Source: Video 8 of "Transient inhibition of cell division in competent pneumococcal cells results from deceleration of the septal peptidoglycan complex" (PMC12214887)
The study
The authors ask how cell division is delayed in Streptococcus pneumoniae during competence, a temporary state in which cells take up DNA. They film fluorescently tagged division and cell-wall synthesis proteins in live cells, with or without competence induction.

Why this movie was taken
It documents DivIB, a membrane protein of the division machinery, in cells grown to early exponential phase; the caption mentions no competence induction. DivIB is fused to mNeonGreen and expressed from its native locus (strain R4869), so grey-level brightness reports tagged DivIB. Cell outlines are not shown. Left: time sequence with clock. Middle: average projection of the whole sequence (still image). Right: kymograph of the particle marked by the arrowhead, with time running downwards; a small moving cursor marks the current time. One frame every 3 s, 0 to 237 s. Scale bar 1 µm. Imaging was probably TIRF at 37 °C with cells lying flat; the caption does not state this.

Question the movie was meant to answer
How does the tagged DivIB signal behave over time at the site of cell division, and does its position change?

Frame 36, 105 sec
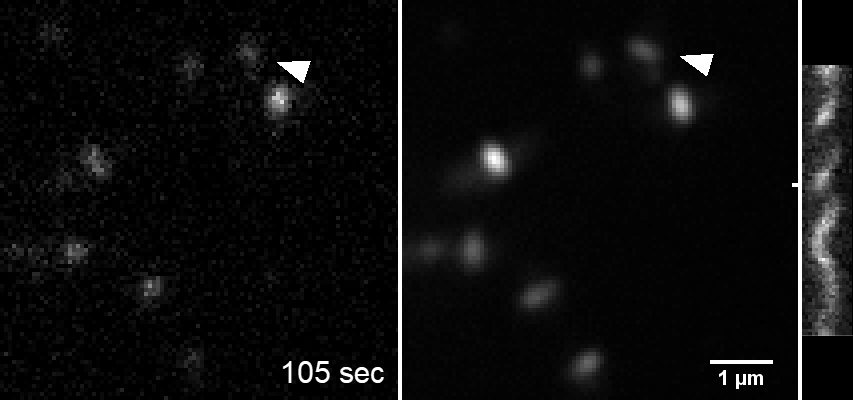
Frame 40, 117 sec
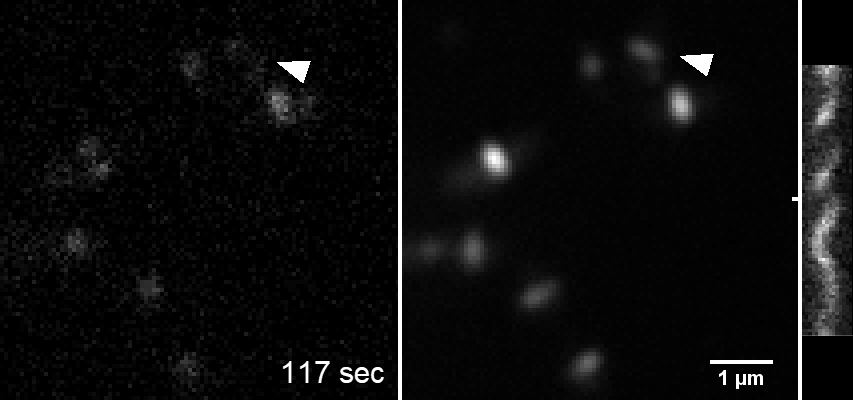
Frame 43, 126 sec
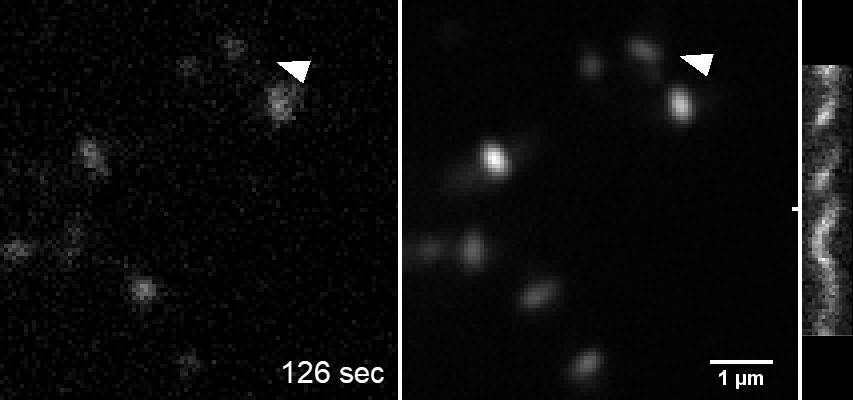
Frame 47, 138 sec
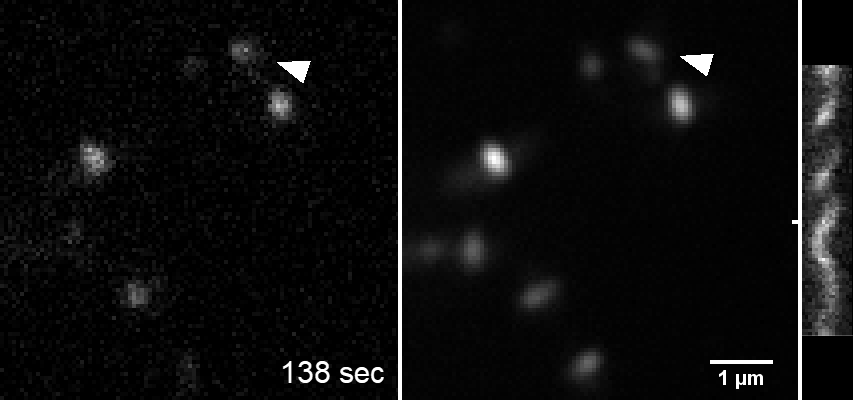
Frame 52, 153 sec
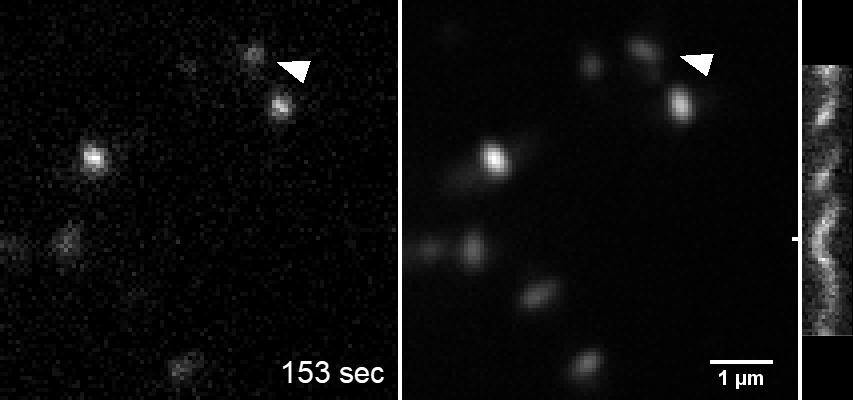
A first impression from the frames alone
Two gapless reversals share a hold, a similar return speed and a dimmer return. Seen: at both sites the DivIB focus halts for roughly 10 s at the end of the axis, then retraces its path at 11–13 nm/s without vanishing. It dims during the return at the two-lobed site, and near the end of the return at the marked site, where it also slows. True reversal is one reading: DivIB could follow a synthase that switches direction. Inference: a complex rounding the ring edge onto a far side that is still weakly lit would give the same hold, return and dimming in projection, especially in a narrow ring. The first two passes at the marked site vanished instead, so either illumination or ring depth changed, or these are different events. A second complex moving oppositely also remains possible.

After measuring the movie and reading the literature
Division protein turns back without disappearing
At two of seven division sites in one movie, a bright spot of the division protein DivIB stops for about ten seconds and travels back; this may be a real change of direction, as already reported for DivIB in another bacterium, but two crossing complexes or travel round a narrow ring are not excluded.

DivIB belongs to the machinery that builds the pneumococcal cross-wall. Whether one complex truly reversed cannot be settled here: that needs single-molecule labelling or upright cells, and this is the paper's only DivIB movie.

What is seen is solid. Two of seven sites show an unbroken V-shaped trace. The marked focus goes out at 11.2 nm/s, is nearly still from 153 to 165 s, and returns fast, then creeping, at 6.1 nm/s on average. The second goes out at 12.0 nm/s, waits from 102 to 117 s, and returns at 12.0 nm/s. The claimed dimmer return fails at both when compared mid-path: 94% of outward at the marked site and 136% at the other.

Several measurements go against a simple reversal. The second site's return is brighter, so it may be another complex. A smooth loop fits each V better than straight legs with a hold. The return path lies 29-38 nm to one side of the outward path. I first put this down to slow drift because single passes follow the clock, but with drift and direction fitted together, 18-20 nm still goes with direction at both sites. That is what a slightly tilted ring seen from the side could give.

Other measurements go against the loop. Fitted to each V, it misses earlier positions at both sites (correlation 0.0 and -0.76), and the second site is empty when the loop predicts the next pass. Seven late frames at the marked site correlate at 0.94, yet miss by 93 nm. With shallow illumination the far side should be 2-20% as bright (calculated), but the illumination of this movie is not stated. The marked focus also turns at full brightness where two earlier passes were fading.

I give a change of direction about 45%, mostly on the strength of one site; a hand-over between two complexes 28%; ring-edge travel 22%; drift 5%. Cause is untested.

The paper says DivIB moves both ways. It draws V-shaped traces for PBP2x, FtsW, PBP2b and RodA, not DivIB, and does not discuss turning in the passages I read. The nearest result is in S. aureus, where single DivIB, FtsW and PBP1 molecules switch between clockwise and counter-clockwise movement; B. subtilis PBP2B also changes direction. At most, two events in a new species remain as new.

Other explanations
1) Two complexes, one leaving as an opposite one enters: about 28%; the leading rival at the two-lobed site. For: brighter return, earlier multiple foci there, opposite-moving ComM patches crossing in Fig. 1g. Against: needs coincidence in time and place; no brightness bump and no broadening at the hold, though two foci closer than about 100 nm would not broaden the spot visibly.
2) Ring-edge travel onto the far side: about 22%. For: sinusoid BIC (period 76-84 s, radius 160-200 nm) and the residual direction-linked offset. Against: a loop fitted to each V does not carry over. At the two-lobed site earlier positions correlate -0.76 with its prediction (error 238 nm; 24 frames), and it is empty through the predicted next outward leg (aperture signal 429 v 2201 in the V). At the marked site earlier passes correlate 0.0 (15 frames); later frames do correlate (0.94, only 7 frames) but miss by 93 nm, worse than a constant (77 nm). Other complexes could produce the earlier passes, so this is not a clean refutation. Brightness: with 100-200 nm TIRF depth the far centre should be 2-20% of near (calculated), against 94% and 136% seen; but the illumination of Movie 8 is not stated and Fig. 3's legend says both TIRFM and HILO, so this test is conditional.
3) Drift producing the turn itself: about 5%. Drift explains part of the sideways offset; neighbouring foci gave no consistent drift vector, but turns of 300-400 nm at different times are too large.

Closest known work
PMC10994846 (opened, passages), nearest: S. aureus FtsW, PBP1 and DivIB single molecules; a fraction switch between clockwise and counter-clockwise around the septum; authors suggest a new strand started in the opposite direction. Same protein and behaviour. Left as new: at most the species, plus a hold of about 12-15 s, in two unproven events.
PMC10994842 (opened, passages): abrupt direction changes of B. subtilis PBP2B, attributed to several synthases pulling oppositely. Different protein.
PMC11208587 (opened, passages): B. subtilis elongasome reverses and pauses, end-on. Side-wall machinery.
PMC6386697 (opened, passages): pneumococcal PBP2x and FtsW move in one direction or the other for as long as 30 s; no reversal in the passages returned; its SI was not available.

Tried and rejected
Dimmer return at matched position: rejected, 0 of 2. 'Offset is only drift': my own first conclusion, withdrawn, since a direction effect of 18-20 nm remains after a linear time term. Neighbouring foci as drift markers: inconclusive. Loop versus hold model: loop preferred within the V, poor outside it. Spot broadening as a sign of two complexes: none found, but insensitive below about 100 nm. Counting turns in other movies: too crowded to track reliably (a check failed).

